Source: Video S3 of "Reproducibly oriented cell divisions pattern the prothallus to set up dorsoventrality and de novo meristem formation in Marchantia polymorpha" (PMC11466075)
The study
The authows follow sporelings, the young plants that grow from single haploid spores, by live confocal imaging, 3D reconstruction and mutants, to learn how the plant body is built cell by cell before it has a meristem.

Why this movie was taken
It is part of the basic description of early sporeling development, in plants without a developmental mutation. The sporeling carries two mScarlet markers, one in nuclei (proMpROP:mScarlet-NLS) and one at the plasma membrane (proMpUBE2:mScarlet-AtLTI6), both shown in the same grey channel. Membranes outline the cells; nuclei help verify cell number, and loss of the nuclear signal was used to predict a coming division. There is one panel, with parts of other objects at the edges. The related figure describes imaging between days 4 and 5, for 24 h with 30 min frames; this file has 28 frames and no printed clock, so its exact span is unsure. Scale bar 20 µm.

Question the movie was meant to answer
Which cells of the sporeling divide, when, and how are the new walls oriented?

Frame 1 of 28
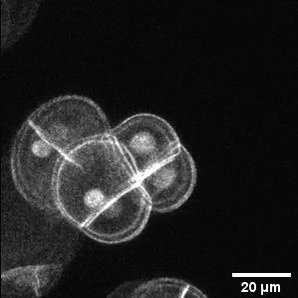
A Marchantia sporeling builds its body from a single haploid spore by growing and partitioning its cells before any meristem exists. Because walls hold plant cells in place, each division plane permanently shapes the body. At mitosis the nuclear envelope breaks down and the NLS marker spills into the cytoplasm. A phragmoplast then builds a cell plate between the daughter nuclei, and the LTI6 membrane marker should reveal it as a new partition. The movie can therefore show which cell divides, when, and in what plane.

At the start, the sporeling is already multicellular. In the two lobes in sharpest focus, four cells meet at a cross, probably the four-celled plate this study describes: one partition runs along their common axis, and another lies roughly across it, at the constriction between the lobes. The outer walls bulge between these junctions, as expected of turgid cells held at their partitions. A further pair of cells behind, split by its own wall, probably belongs to the older early cell mass. Its wall shows through the largest cell, so the view seems to merge several depths.

Distinct nuclei in three focal cells indicate interphase; the fourth, beside the largest across the axial partition, shows only a faint NLS patch. The outermost two have large, broad nuclei, while the biggest cell has a compact one close to its partition. Nuclei flanking the rear wall may be sisters from a recent division, but position alone cannot date it.

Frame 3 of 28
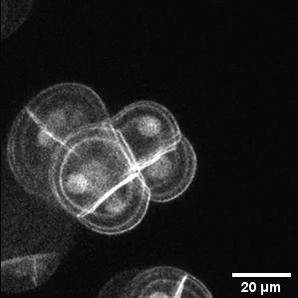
No cell has completed a division over this interval: the LTI6 marker shows the same cross of partitions and no new cell plate. The largest cell still holds a compact NLS-labelled nucleus, which now lies roughly twice as far from the partition along the common axis as at the start. Cytoskeletal forces probably reposition it within the cytoplasm. Such movement can precede division in plant cells, but it also occurs in interphase, and a tilt of the sporeling could add to the apparent shift.

A diffuse haze has appeared beside this nucleus. Because the nucleus remains distinct, the haze is unlikely to be NLS protein released at mitosis; it more likely comes from an out-of-focus nucleus or cytoplasm at another depth. The doubled cell outlines also point to a change of depth, so they need not mean growth or new walls.

The upper outer cell's nucleus now looks more compact, so the size difference noted earlier should not be read as a stable difference between cells.

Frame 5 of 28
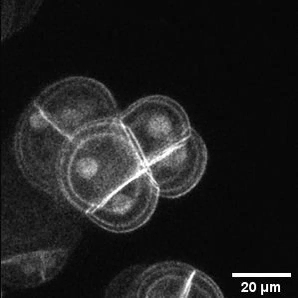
The sporeling remains between divisions, while nuclei in at least two cells change position inside fixed walls. No new LTI6-marked partition forms, and the cross of walls is intact. In the largest cell, the nucleus travels about 3 µm farther from the axial partition, staying near the outer side. Because it shifts relative to this cell's own walls, drift of the sporeling cannot explain it, though tilt could add a little. Actin or microtubules probably drive the movement; whether it positions the nucleus for division is still open.

The haze beside this nucleus disappears while the nucleus stays distinct, strengthening the case against mitotic release of NLS protein.

Behind, one nucleus slides along the rear wall toward its outer end, mostly early in the interval, and the pair flanking that wall now lies farther apart. Separating sisters could do this, but so could independent migration. The lower focal nucleus briefly looks compact, then broad again, so its apparent size gives no sign of imminent mitosis.

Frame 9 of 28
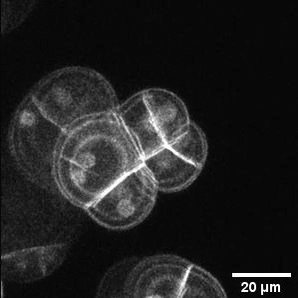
Three of the four focal cells enter division almost together. Both outer cells lose their distinct NLS-labelled nuclei in the same frame (frame 6). In the upper one the signal returns as two nuclei flanking a faint, incomplete LTI6-marked plate; in the lower one a round nucleus re-forms on the inner side before its plate is seen. One frame later both cells have a complete wall. The two walls cut across the axial partition and meet it at nearly the same point from opposite sides, perhaps because the neighbours share geometry or positional cues. The study describes the first oblique divisions that turn the plate into a disc as synchronized and aligned at the major axis, and this pair fits that description.

The largest cell follows. Its nucleus swells near the outer side, loses its signal, and reappears as two nuclei with a short plate between them. The plate touches the outer wall but has not visibly crossed the cell, consistent with a phragmoplast expanding from one side around a probable vacuole. Division where the nucleus had moved supports premitotic positioning.

The fourth cell's nucleus also vanishes for one frame, then returns compact. No plate crosses the open part of the cell, but extra membrane lines begin to show beside the older cross partition. The nucleus may only have left the imaged depth, or the cell may have divided along a slanting wall.

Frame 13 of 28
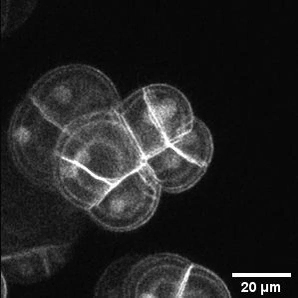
The largest cell completes its cytoplasmic division. Its LTI6-marked plate spans the cell within one frame, supporting outgrowth of a one-sided phragmoplast, and brightens where it joins the axial partition. The division looks unequal in this view, with a smaller outer and a larger inner daughter. The axial partition then bends at the new junction, perhaps as turgor and wall tension rebalance around it, and the new wall's end appears forked there, as a slanting wall seen at several depths could.

The daughter nuclei first separate, the inner one moving well into the cell, then return to opposite sides of the new wall. Such movement is probably cytoskeletal; in moss, a KCH kinesin drives nuclear transport (work cited in PMC8298521). Closeness to the wall alone therefore cannot date a division, as in the rear pair.

The fourth cell gains no wall across its open part. However, two or more membrane lines now run from the axial partition to the outer wall beside the older cross partition, and a fainter NLS patch lies next to its compact nucleus for a time. A slanting new wall with a second nucleus would look like this, but so would the old partition and cytoplasm at another depth. The outer lobe bulges about 2 µm farther, consistent with expansion, though tilt may contribute.

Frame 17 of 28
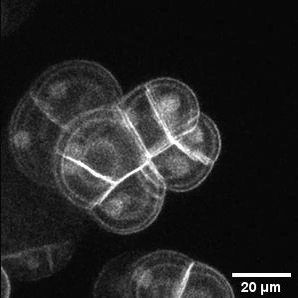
The sporeling gains no further wall and enlarges. Its opposite outer edges move apart, and its span from the rear cells to the outer lobe lengthens by about 2.5 µm. Drift cannot explain this, although a small change of focus could contribute. The widening spans both the former largest cell and the outer lobe, consistent with turgor stretching yielding walls in several cells rather than one growing tip.

In the upper inner daughter, the nucleus leaves the new wall, and by the end only a weak signal remains beside the older partition. The cytoskeleton probably relocates it after cytokinesis, while its fading most likely means it left focus. The nuclei of the former largest cell's daughters stay close to their shared wall, so nuclear departure is not synchronized across sister pairs.

The fourth cell keeps one recognizable compact nucleus, and its open part stays undivided. The extra membrane lines beside the older partition persist, so whether it divided earlier along a slanting wall stays open. The fork where the largest cell's wall meets the axial partition comes and goes between frames, which fits a slanting wall sampled at different depths better than a lasting gap.

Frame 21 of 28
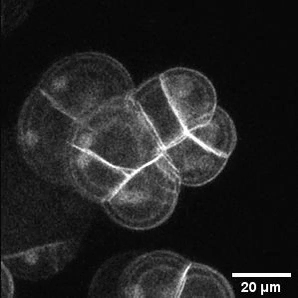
The sporeling keeps enlarging, and one outer-lobe cell loses its distinct nucleus without yet showing a new wall. In the lower inner daughter, born when the lower outer cell divided, the NLS signal spreads into an even haze at frame 20 and stays diffuse at frame 21. The nucleus of its sister, across their shared wall, remains distinct at frame 20, so a general loss of focus does not explain this. Mitotic release of NLS protein is the likelier reading, though migration of the nucleus out of view remains possible.

The span from the rear cells to the outer lobe grows by 1–2 µm before the abrupt shift at the end, and by about another 0.5–1 µm across it. Focus also changes at the shift, so the gradual part is the better evidence of turgor-driven wall yielding.

The two daughters of the former largest cell keep distinct nuclei on opposite sides of their shared wall near its outer end, so neither is in mitosis. The fourth cell shows two adjacent NLS patches by frame 20, then one broad, elongated patch. These may be two nuclei, or one nucleus with cytoplasm at another depth.

The former largest cell's wall forks again where it meets the axial partition, as it did soon after forming. The fork had been absent for several frames, so it probably reflects the depth viewed and is not evidence of another division.

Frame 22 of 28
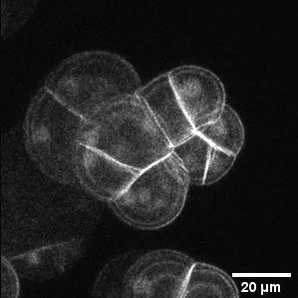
The sporeling starts a second round of division in its outer lobe. The lower inner daughter, itself formed when the lower outer cell divided around frame 8, now has a sharp LTI6-marked wall from the outer surface to its sister partition, where no wall stood one frame earlier. Its nucleus had been diffuse for the two frames before, so NLS release followed by a complete wall matches the first-round divisions. The plane turns steeply relative to the previous one, so this cell line has changed division direction and gained a wedge-shaped outer daughter. Cell geometry may favour such a plane, but the frames do not test this. The new wall looks double near its junction, probably because it slants through the depth of the view.

The upper outer nucleus sharpens again, so its earlier blur is best read as focus. The sister of the dividing cell, the lower outer daughter, keeps a rounded though fainter nucleus and no plate.

In the fourth cell, the elongated patch resolves into two faint spots, much as two patches lay there before it. No plate lies between them, so they cannot be read as newly separating daughter nuclei; two nuclei at different depths remain possible. The upper inner cell stays undivided.

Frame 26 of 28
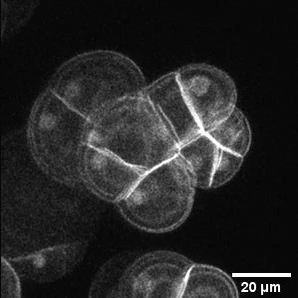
The sporeling consolidates its second-round division. In the lower inner cell's progeny, an NLS-labelled nucleus becomes clearer in the wedge-shaped outer daughter, and a fainter one appears in its sister across the new wall. This supports nuclear re-formation after mitosis and fixes the changed division direction in this lineage.

The neighbouring lower outer daughter loses its nucleus altogether for one frame (frame 23), leaving an even haze, then regains a patch that becomes streaked. The upper outer nucleus stays distinct in that same frame, so a general blur does not explain the loss. The cell may have gone through mitosis shortly after its sister, but no nuclear pair or complete wall follows in this view, and movement of the nucleus out of the imaged depth could do the same.

The fourth cell settles to one compact nucleus beside the axial partition, with no plate across its open part, although a sister nucleus or slanting wall at another depth cannot be excluded.

The rear nucleus migrates about 4 µm toward the shared rear wall, probably carried by the cytoskeleton. The doubled older partition holds no nuclei between its lines, so a slanting wall or the two cells' separate membranes explain it better than division.

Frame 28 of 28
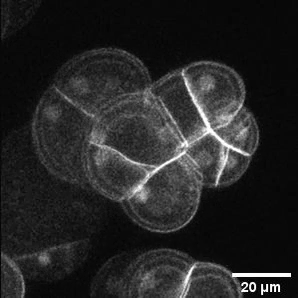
The sporeling ends the movie mostly in interphase, with no further complete LTI6-marked wall. Both daughters of the second-round division now hold clear, separate nuclei on either side of their wall, as expected once nuclei have re-formed after cytokinesis.

The lower outer daughter keeps its streaked signal, which condenses into a short bar, but gains neither a nuclear pair nor a wall reaching its edges. Earlier divisions here went from nuclear loss to a complete wall within about two frames, and this cell lost its nucleus five frames ago, so division is not shown. Similar streaks lie in the upper outer daughter next to it, so an oblique view of cortex or membranes is likelier, though a wall lying nearly flat in the view remains possible. The fourth cell's bright, compact nucleus stays against the axial partition, so it is probably in interphase.

A second faint patch appears in the upper rear cell without a plate, so it may be a nucleus or cytoplasm at another depth.

Four divisions are secure in this view: three nearly together, then one in a turned plane. A fifth, slanting division in the fourth cell early on is possible but unproved. Neighbouring cells therefore differ in both division timing and orientation.

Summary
A Marchantia sporeling enlarges, as expected of turgor stretching yielding walls, while divisions partition it into cells that cannot slide past one another. Each division plane therefore becomes lasting body architecture. If frames are 30 min apart, the movie covers about 13.5 h, but no clock confirms this.

Through frame 5 (about 2 h), the six visible cells stay undivided, and the largest cell's nucleus moves to the outer side. Both outer-lobe cells lose their distinct nuclei at frame 6 and have complete walls at frame 8 (about 3.5 h). The largest cell loses its nucleus at frame 8, shows a partial LTI6-marked plate at frame 9 and a complete wall at frame 10 (about 4.5 h).

From frames 10 to 21, nuclei relocate and the sporeling expands without confirmed new walls. The lower inner daughter loses its nucleus at frame 20 and has a complete wall in a turned plane at frame 22 (about 10.5 h); its daughters have distinct nuclei by frame 28. Overall, the sporeling lengthens fairly steadily from roughly 65 to 78 µm, through divisions and pauses alike, with some uncertainty from focus changes.

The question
The movie answers the question partly. Both outer-lobe cells divide first, the largest cell about an hour later, then the lower inner daughter. The first three divisions fit the synchronized oblique divisions by which, the study says, the four-celled plate becomes a disc.

The two outer-lobe walls cut across the axial partition. The largest cell's wall runs from its outer side to that partition, probably unequally. The fourth wall turns steeply from its predecessor, joining it to the outer surface.

The fourth focal cell is unresolved: its nucleus vanished for one frame with the others, and extra membrane lines followed beside the older partition, but neither proves a division. The lower outer daughter also lost its nucleus briefly at frame 23 without a confirmed wall, and the rear pair shows none. NLS loss preceded every secure division, but nuclei also left view without one being shown. The view seems to merge several depths and cannot give three-dimensional wall orientation, volumes or a complete cell count.

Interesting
1. The outer-lobe walls meet the axial partition almost opposite each other (frames 8 to 28), whereas plant cells often avoid four-way junctions. The neighbours may share geometric or positional cues. The alignment is clear in this view, but its cause is a guess. Three-dimensional segmentation compared with geometric division models, plus imaging of preprophase microtubules, would test it.

2. The lower inner cell's new wall appears 14 frames after the wall that created it, about 7 h at 30 min, while its sister gains no confirmed wall despite a brief nuclear loss three frames later. Sisters may divide slightly out of step, or the second may have delayed or divided out of view. The order is secure; its generality is not. Cell-cycle reporters and volume tracking across many sporelings would test this.

3. The axial partition bends where the largest cell's new wall joins it, and a fork at the junction comes and goes (present in frames 11–14, absent in frames 17–20, back at frame 21). Wall tension may reshape older partitions; the intermittent fork points to a slanting wall rather than a lasting intercellular space. The bend is fairly certain, its mechanism is not. Laser ablation of the new wall and wall-stained z-stacks would separate these possibilities.

